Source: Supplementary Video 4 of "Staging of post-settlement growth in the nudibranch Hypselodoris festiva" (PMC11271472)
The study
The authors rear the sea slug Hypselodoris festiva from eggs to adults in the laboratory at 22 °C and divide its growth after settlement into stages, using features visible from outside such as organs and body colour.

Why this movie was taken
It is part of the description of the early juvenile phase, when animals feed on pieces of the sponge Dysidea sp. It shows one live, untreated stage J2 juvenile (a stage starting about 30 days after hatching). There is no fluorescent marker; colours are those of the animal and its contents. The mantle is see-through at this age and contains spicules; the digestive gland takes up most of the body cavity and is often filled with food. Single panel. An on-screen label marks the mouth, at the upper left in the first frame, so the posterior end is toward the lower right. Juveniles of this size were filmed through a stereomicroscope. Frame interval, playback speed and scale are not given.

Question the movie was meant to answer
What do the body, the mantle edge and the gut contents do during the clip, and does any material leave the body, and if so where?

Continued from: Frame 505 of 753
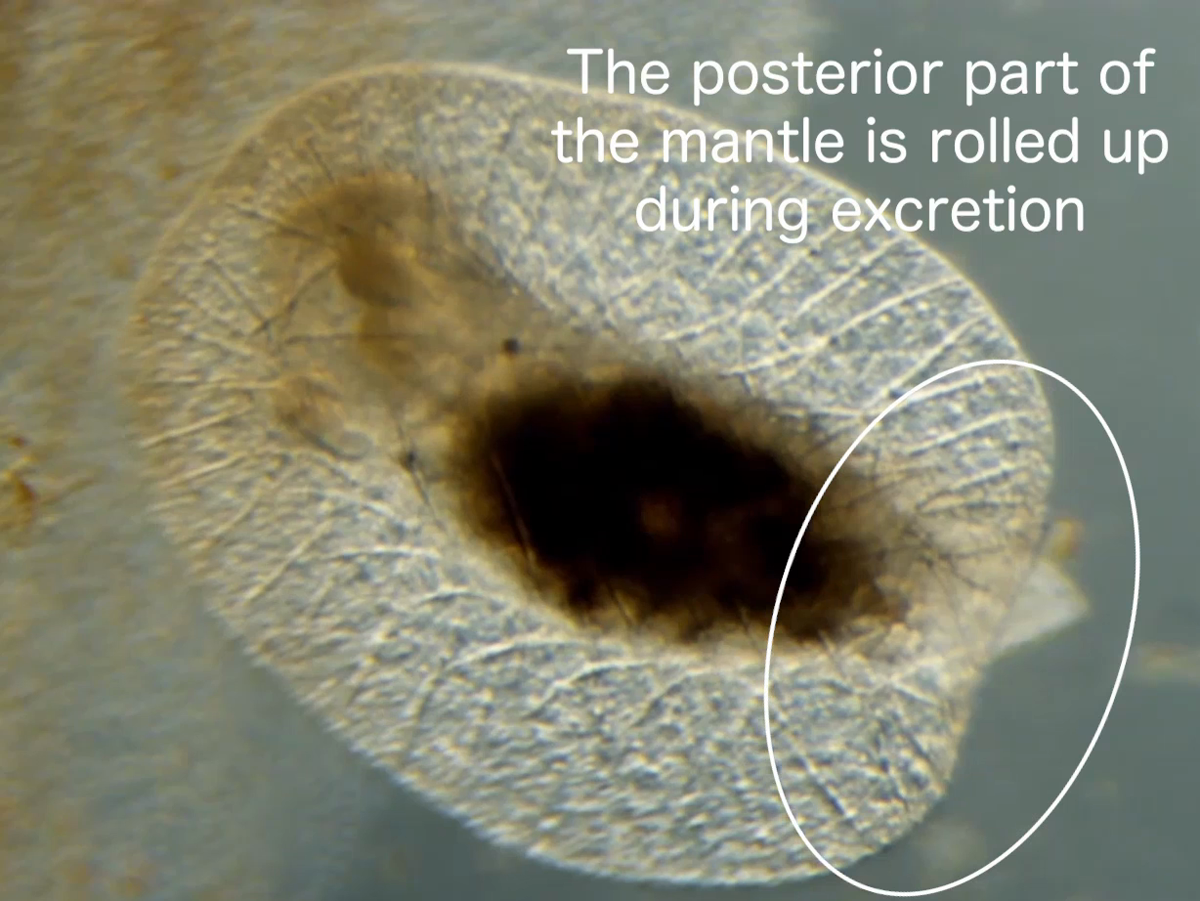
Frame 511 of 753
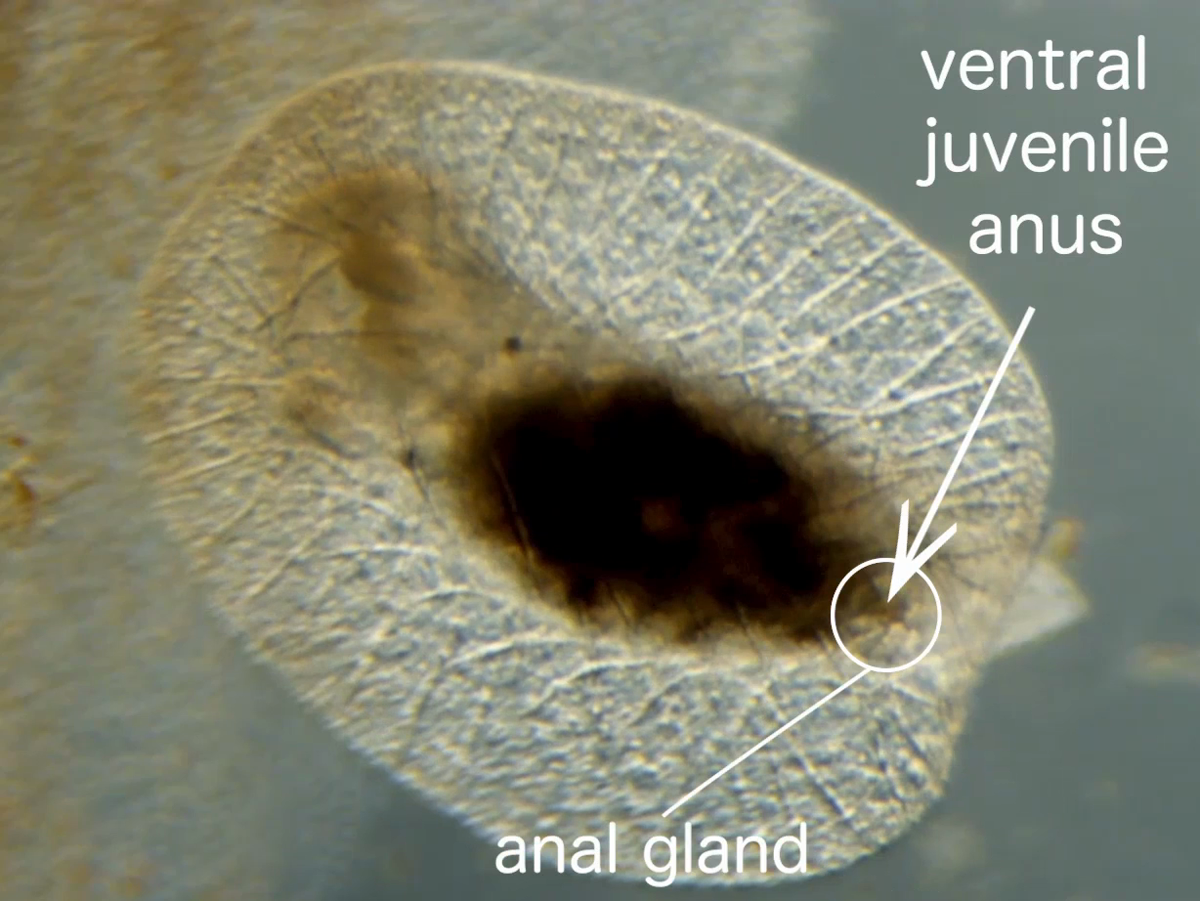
The juvenile holds its rear mantle rolled up, with the foot tip exposed and the brown piece still beside it. No clear new movement occurs and nothing is seen emerging, though the clip may again be held still for labelling.

The authors now mark a ventral juvenile anus beside the anal gland, at the rear end of the digestive gland. This confirms my suggestion that the anus still opens beneath the mantle at this stage, so waste must pass between the skirt and the foot to reach open water. Rolling the rear skirt shortens that covered path and probably keeps faeces from being trapped there.

The small reddish-brown patch that appeared as the orange-brown spot faded lies almost exactly at this marked site. This strengthens the idea that residue has reached the end of the gut, although its movement there was not followed. The brown piece at the mantle edge has not moved since the skirt uncovered it, so it is not evidence of expulsion.

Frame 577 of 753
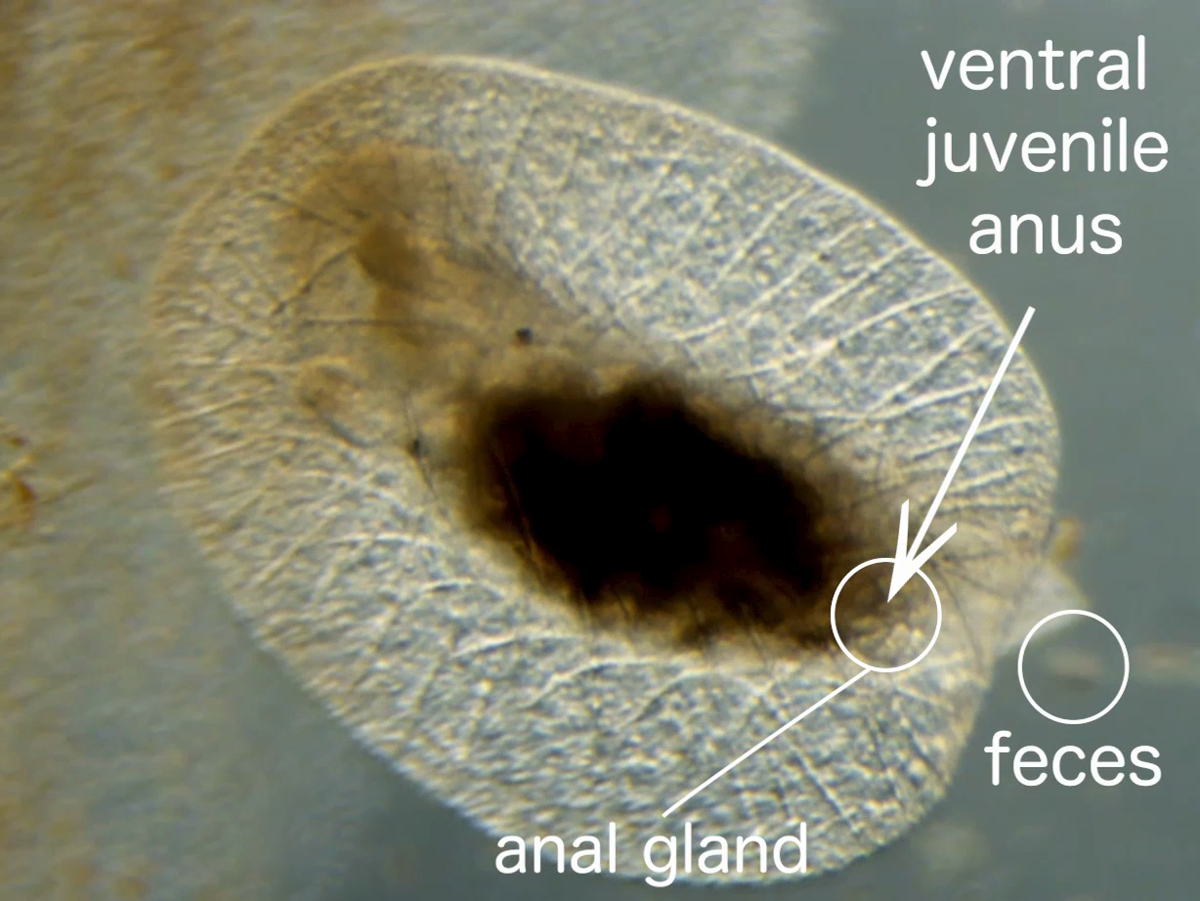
The juvenile now expels a piece of faeces past its rolled rear mantle. No material lies outside the edge at frame 565; at 567, one end of a pale brown, elongated piece projects from beneath the rolled edge, at the base of the exposed foot. It slides outward and stands clear of the body by about 573, when the authors label it feces. The piece is about six per cent of the body length. Its emergence from under the skirt shows release through the shortened path between mantle and foot, though the anus itself is hidden, so passage through the opening is not seen. The reddish-brown patch at the marked anus softens before this, which fits residue leaving the end of the gut. Ciliary currents or gut contraction probably carry the piece out.

After a still stretch that may again be for labelling, the front mantle margin draws back while the eyespots continue to swing toward the side the head had left. The digestive gland's reddish spot fades until the core is nearly opaque, probably another squeeze or slight tilt rather than emptying, since the gland remains loaded. The brown patch in the buccal mass moves with the head, and no bolus enters the oesophagus.

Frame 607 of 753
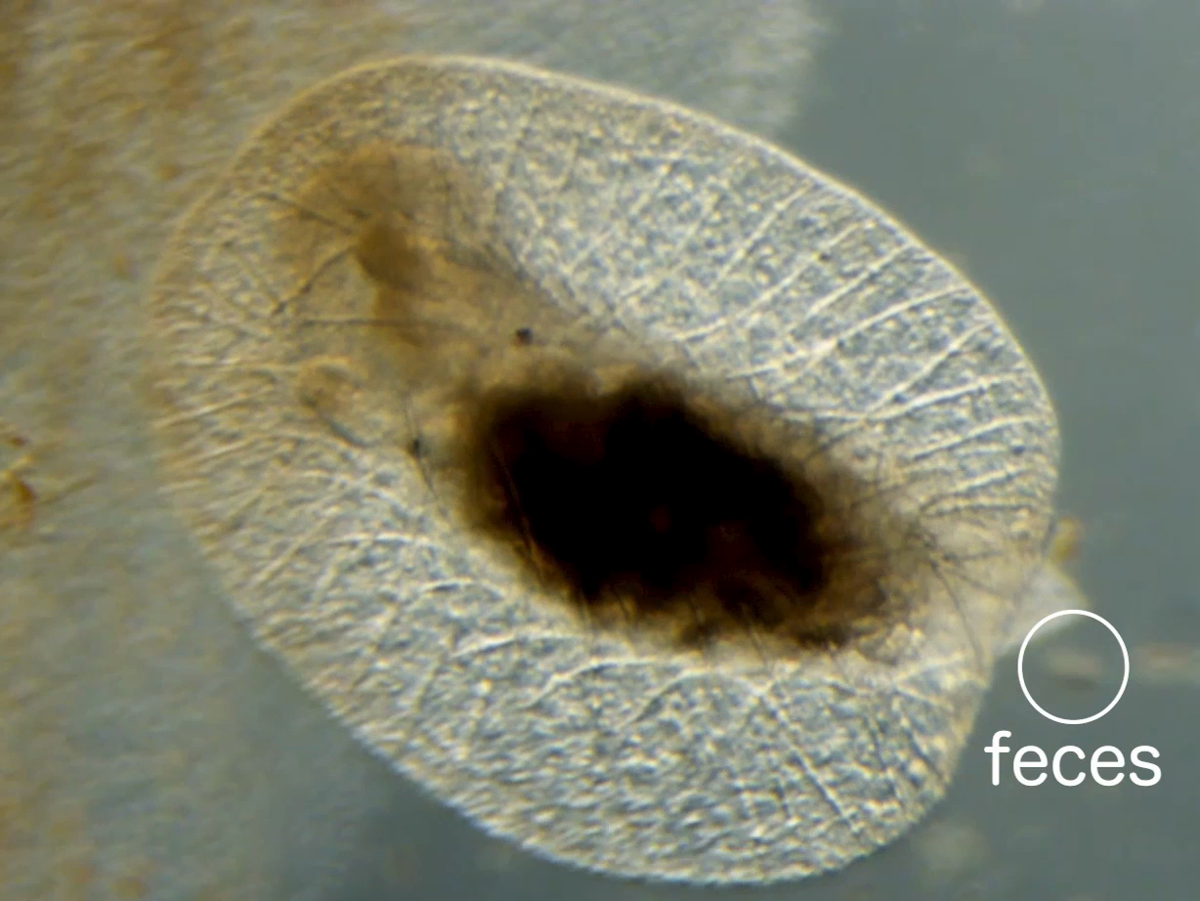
The juvenile makes no visible movement over this interval: the rear mantle stays rolled, the foot tip stays exposed and the faecal piece stays just beyond it. Even the piece in open water does not drift, so the clip is probably held still for labelling, and this says nothing about how long the animal keeps the roll.

With the anus and anal gland labels removed, the outlet region is clearer. Brownish, translucent tissue tapers from the rear of the digestive gland toward the rolled edge. The dark lines that have converged there since the start are still present, so they are lasting structures, perhaps spicules or muscle, along which the skirt may fold. No second pellet is evident near the anal gland. The faint tan strand farther out has lain in the same place since the first frame, so it is debris or older material and not part of this release. The digestive gland remains densely loaded, so any waste released is small compared with its contents.

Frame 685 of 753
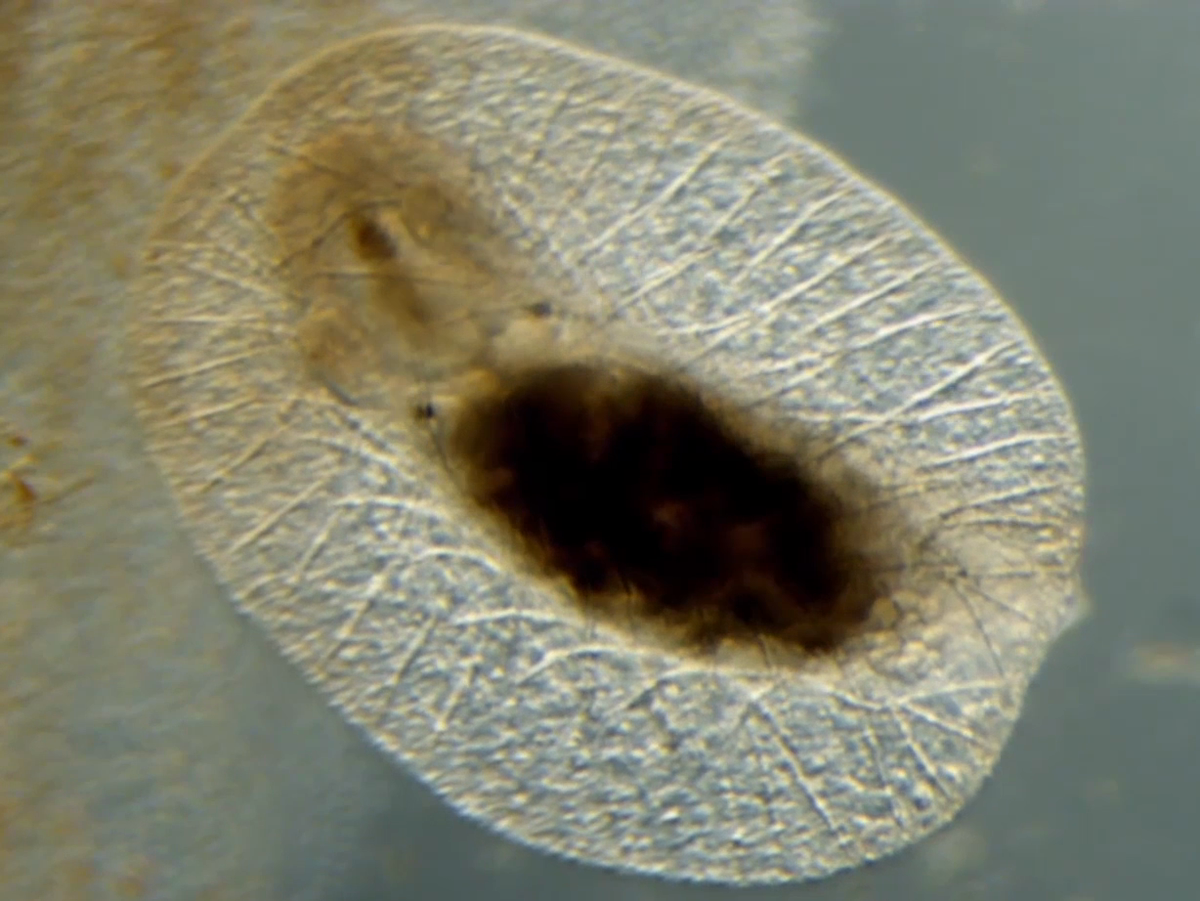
The juvenile is unrolling its rear mantle after defecation. The roll holds until about frame 633, then the skirt gradually spreads back over the foot, whose tip stays nearly still. Muscle that gathered the edge is probably relaxing, perhaps aided by springy spicule-stiffened tissue. The indentation becomes shallower but is not gone. The brown piece beside the foot is covered without being pushed away, as expected if the roll had only uncovered it.

The labelled faecal piece drifts away from the body as soon as the clip moves again. From about frame 611 it travels outward, passes across the stationary tan strand by 619, and leaves the view by about 635. It moves freely while the animal keeps its roll, so water movement, perhaps driven by cilia, probably carries it off. No new material emerges.

The head swings further back toward the side it had left, and the front mantle margin extends forward, so the body is spreading or flattening. The reddish patches in the gland core return as this happens, which fits thinning by flattening as well as a squeeze. In the buccal mass, the diffuse brown patch sharpens into a dark spot with a band pointing toward the oesophagus, but no bolus is seen entering the tube.

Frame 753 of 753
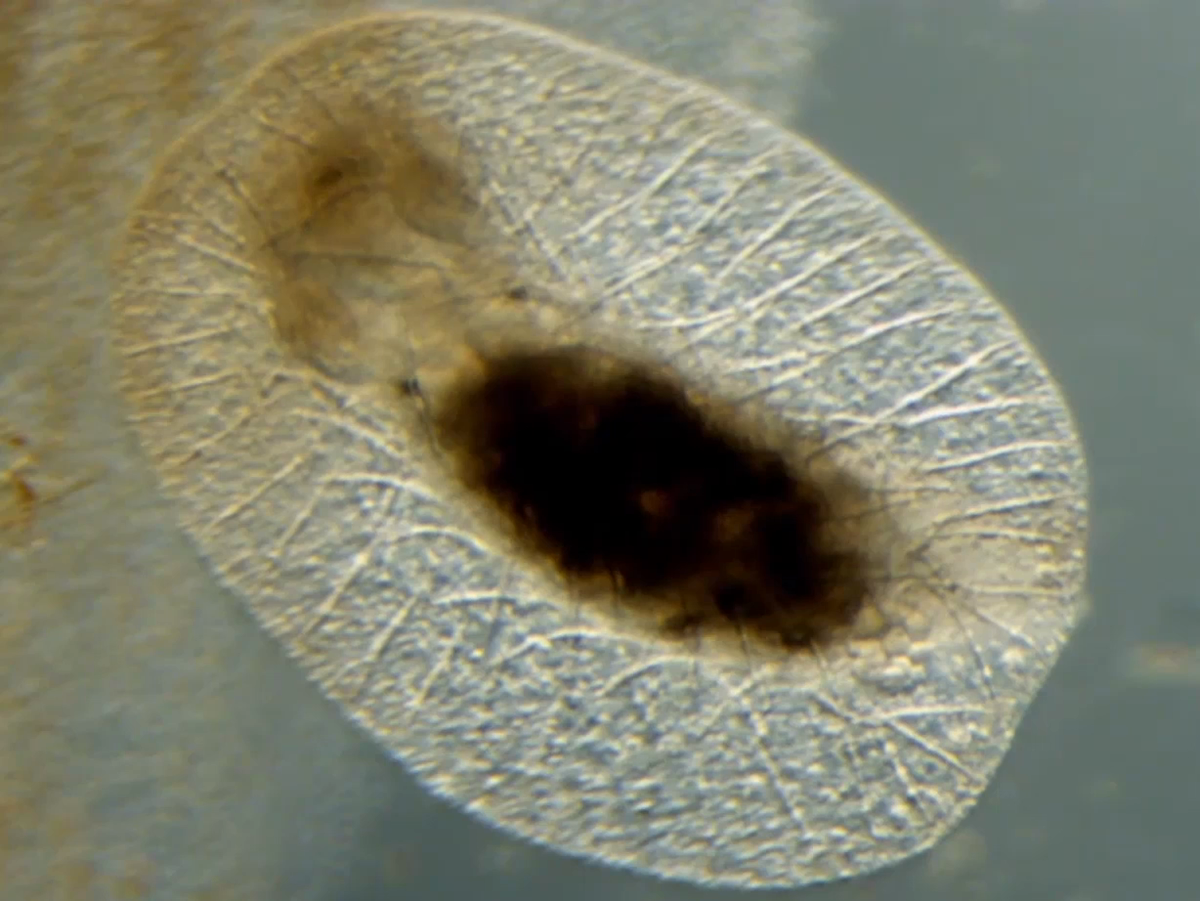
The juvenile keeps stretching its head end forward over the sponge while its rear mantle, already largely unrolled, spreads only a little further. The front margin, eyespots and digestive gland all move toward the head, but the outer rear margin nearly holds its place, so the body is lengthening rather than crawling. The rear indentation flattens and the skirt now almost covers the foot tip. Relaxing mantle muscle probably does this, returning the anus to its usual cover once waste has cleared. The farther tan strand stays in place, and no new material emerges.

In the buccal mass, the dark spot and its rearward band blur into a diffuse brown patch closer to the mouth, probably as the radular apparatus and the food around it shift forward, although tilt or focus could contribute. The band fades without continuing into the oesophagus, so swallowing remains unproven. The gland stays densely loaded with a persistent reddish spot in its core, so the single labelled defecation removed little of its contents.

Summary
The juvenile keeps its front end over sponge while its gut stores and processes a heavy food load. Muscles probably reposition the radula as the buccal mass repeatedly changes shape, but no bolus is seen in the oesophagus. The digestive gland stays packed throughout; translucent patches in its core and front rim come and go, probably as gland-wall squeezing mixes the contents, though body tilt could contribute. The body makes one small forward-and-back pulse (about 33–51), then slowly draws in its rear margin (to 179). It later draws back and pivots (about 305–427), and swings back from about 451.

The rear mantle indents beside the anal gland by frame 427 and rolls up fastest around 480–492, uncovering the foot tip and a piece of debris beside it. This shortens the covered route from the ventral anus to open water. At frame 567 a faecal piece emerges from under the rolled edge at the base of the foot, and it is clear of the body by 573. It drifts off from about 611 and is out of view by about 635. The skirt begins to unroll near 633, is largely spread by 685 and nearly covers the foot by 753, as the head end stretches forward. Frame numbers are not real times: several stretches are held still for labelling, and frames 197–303 replay frames 33–177 without those pauses.

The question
The movie answers most of the question. The body makes small adjustments without sustained crawling, and the rear mantle edge rolls up and later spreads again (427–505 and 633–753), which is clear. The gut contents show reversible local changes, but net transport is not shown and the gland remains full. Material does leave at the rear: the piece labelled as faeces is seen sliding out between the rolled mantle and the foot (567–573). Its passage through the anus is hidden beneath the mantle, so the ventral opening beside the anal gland rests on position and the authors' label. The brown piece beside the foot and the farther tan strand do not move and are not products of this defecation.

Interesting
First, the mantle rolls locally well before the faeces appear, while most of the skirt stays flat. This could be a motor programme linked to filling of the last gut segment: an orange-brown spot shows near the anus before and during the roll, then fades as a reddish-brown patch appears at the marked anus, and that patch softens before the piece emerges. I am sure of the order of the roll and the release, but unsure that these spots are the same material. Filming many defecations from the side, with dyed food, would test it.

Second, dark lines converge beside the anal gland in frames 1, 365 and 753, so the roll did not create this arrangement. They could be spicules or muscle bundles that set where the skirt folds. I am fairly sure they persist, but unsure what they are; phalloidin staining and polarised light would distinguish them.

Third, the gland's core lightens and darkens more than once in the unrepeated footage: it is lighter near frame 91, darker by 131, lighter again from 179 and its continuation after 305, and darker by 365. The front rim often changes the opposite way. This could be contraction travelling between lobes. My confidence is low because tilt competes and the replay adds no independent cycles. Unedited, timed recordings of restrained animals, with and without muscle relaxant, would test it.

